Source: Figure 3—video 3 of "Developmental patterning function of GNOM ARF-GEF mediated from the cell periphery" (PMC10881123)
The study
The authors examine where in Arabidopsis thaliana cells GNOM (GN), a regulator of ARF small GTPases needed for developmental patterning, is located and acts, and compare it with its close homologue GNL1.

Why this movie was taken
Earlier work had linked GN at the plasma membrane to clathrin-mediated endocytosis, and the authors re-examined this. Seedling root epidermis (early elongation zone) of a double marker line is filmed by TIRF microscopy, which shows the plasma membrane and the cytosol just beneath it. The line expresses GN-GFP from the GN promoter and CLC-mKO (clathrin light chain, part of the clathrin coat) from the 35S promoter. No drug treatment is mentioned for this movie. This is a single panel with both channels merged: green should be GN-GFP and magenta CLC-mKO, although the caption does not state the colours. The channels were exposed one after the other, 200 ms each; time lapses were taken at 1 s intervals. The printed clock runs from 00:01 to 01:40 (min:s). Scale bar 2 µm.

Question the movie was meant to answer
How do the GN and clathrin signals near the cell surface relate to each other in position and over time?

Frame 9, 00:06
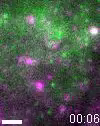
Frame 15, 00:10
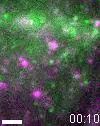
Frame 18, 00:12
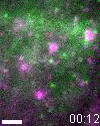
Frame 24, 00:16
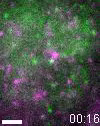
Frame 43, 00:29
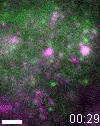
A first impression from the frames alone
Small clathrin foci recur about half a micrometre from the same GNOM sites. Seen: beside the low right-flank site, a small clathrin focus comes and goes about 0.5 µm away in the first 12 s, and another stays at 0.5-0.6 µm from about 01:19 to 01:38. Small foci also appear about 0.4-0.8 µm from the upper of the two lower puncta at 00:37, 00:44-00:46 and 01:18-01:24. Inference: GNOM could mark the border of a membrane patch where pits recur without entering the coat. The overlap figures in the summary cannot exclude this: they used a radius of 0.25 µm, and shifting the channels in time preserves any fixed spatial pattern.

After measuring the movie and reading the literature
Clathrin pits near GNOM spots look like chance
Small clathrin pits do keep appearing about half a micrometre from two GNOM spots on one plant cell surface, but over all 24 GNOM spots in that movie they are no more common at that distance (63 seen, 66 expected) than around displaced positions.

Two tests could not be run: a second GNOM-clathrin field, and a pit marker such as TPLATE beside GNOM. Everything about GNOM below rests on one field.

GNOM forms long-lived spots at the surface of Arabidopsis root cells, which the authors call distinct from clathrin-coated pits. The first reader saw small clathrin foci returning about half a micrometre from two of them and suggested that GNOM borders a pit-prone patch.

The sightings are real. In the separate channel movies I tracked foci that stayed in place. Beside the flank spot they sat at 0.61 µm (1-13 s), 0.51 µm (83-98 s) and 0.48 µm (87-100 s); beside the upper of the two lower spots at 0.46 µm (33-45 s), 0.81 µm (42-53 s) and 0.49 µm (73-93 s), among others. They lie at many angles, and one sat on the flank spot itself for 17 s.

The inference fails the test the reader asked for. Around 24 of 24 GNOM spots, 63 stationary foci lay at 0.3-0.7 µm, where displaced copies of the GNOM pattern predict 66 (p=0.70). Locally shifted sites agree. Planted foci were detected in 92% of trials at a ratio of about 1.32 but missed at 1.23, so a weak effect is not excluded.

Some results go against me. The two named spots have 12 foci where 5.4 are expected (p=0.001), and the eight brightest spots lean upward, 24 against 19.4 (p=0.12). But the named pair was chosen because foci had been seen there. The other 22 spots have 51 against 60.9 expected, and counts vary between spots no more than between random points (p=0.41). Three or more of 17 random points match the busiest spots in 24% of draws.

Arbitrary cortex does the same. In 2 of 2 CLC2-GFP movies, one wild type and one gnom mutant, random points have a median of five stationary foci in the same ring, and most such tracks vanish when frames are shuffled. These are etiolated seedlings, not roots, so they show only that such recurrence needs no GNOM.

Seen: recurring foci beside two spots, and no overall excess. Inferred, about 90%: chance neighbours on a cortex crowded with pits, as the paper's densities suggest. Untested: mechanism, and whether each focus is an endocytic pit. The paper's Figure 3 shows such neighbours without comment.

Separately, 13 tracks fell within 0.2 µm of 9 of 24 GNOM spots, 5.8 expected. Crosstalk of about 13% and passing Golgi or endosome bodies leave this unproven. It cautions against a strict 'distinct' but does not support a border.

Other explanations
1. GNOM marks the border of a pit-prone patch (about 5%). For: the two named sites; clathrin occupancy at 0.3-0.7 µm of 76 of 100 s beside the upper site (top 2% of random points; flank 59 s, top 14%); upward lean of the eight brightest sites (p=0.12). Against: no excess over 24 sites, over the 17 brighter (ratio 1.07, p=0.36) or over the other 22; GN brightness against count rho 0.27, p=0.30, n=17; scattered angles.
2. Misregistered channels displacing true overlap (<2%). Against: cross-correlation peaks at zero shift.
3. Noise or mobile Golgi/TGN bodies for the named foci (<3%). Against: tracks stay in place up to about 20-30 s; 252 against 21-58 shuffled.
4. GNOM repels foci (about 2%). For: the other 22 sites lean low (p=0.06 for depletion). Against: all 24 show none (p=0.30), and the core within 0.2 µm has an excess (13 against 5.8).

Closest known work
Nearest, opened: PMC10881123 (source). Same movie; reports GN structures distinct from pits and unchanged pit density in gn^s; does not test distances. What is left as new is only the negative distance test in one field. It cites Naramoto 2010 for GN-clathrin co-localisation; that paper was not found by search, so is known here only through the source. PMC7615741 (opened at selected passages): plant endocytosis organised by TPLATE-complex condensates nucleating through anionic phospholipids; same process, no GNOM in the passages read. Not opened, listings only: PMC5401915 and PMC9623095 (plant endocytic foci, clathrin dynamics), PMC5943408 (GBF1 at clathrin-independent sites in animal cells).

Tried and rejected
Misregistration: cross-correlation peaks at zero shift. Green bleed into red: the brightest GN site has red -2.4 at its core. Red bleed into green: GFP rises 3.4 for a CLC rise of 26 at small foci away from GN (n=152), so about 13% crosstalk or shared signal exists.
Hotspot reuse: non-overlapping tracks recur within 0.2 µm more often than at larger distances (3.58 against 1.78-2.49 per unit area), but not at 0.2-1.2 µm; broken tracks may contribute.
Side result, outside the claim: 13 CLC tracks lie within 0.2 µm of 9 of 24 GN sites, 5.8 expected (p=0.001); 9 tracks at the 17 brighter sites (p=0.016). This speaks against strict 'distinct', but crosstalk, Golgi/TGN bodies, permissive site choice and several bands tested leave it unproven.

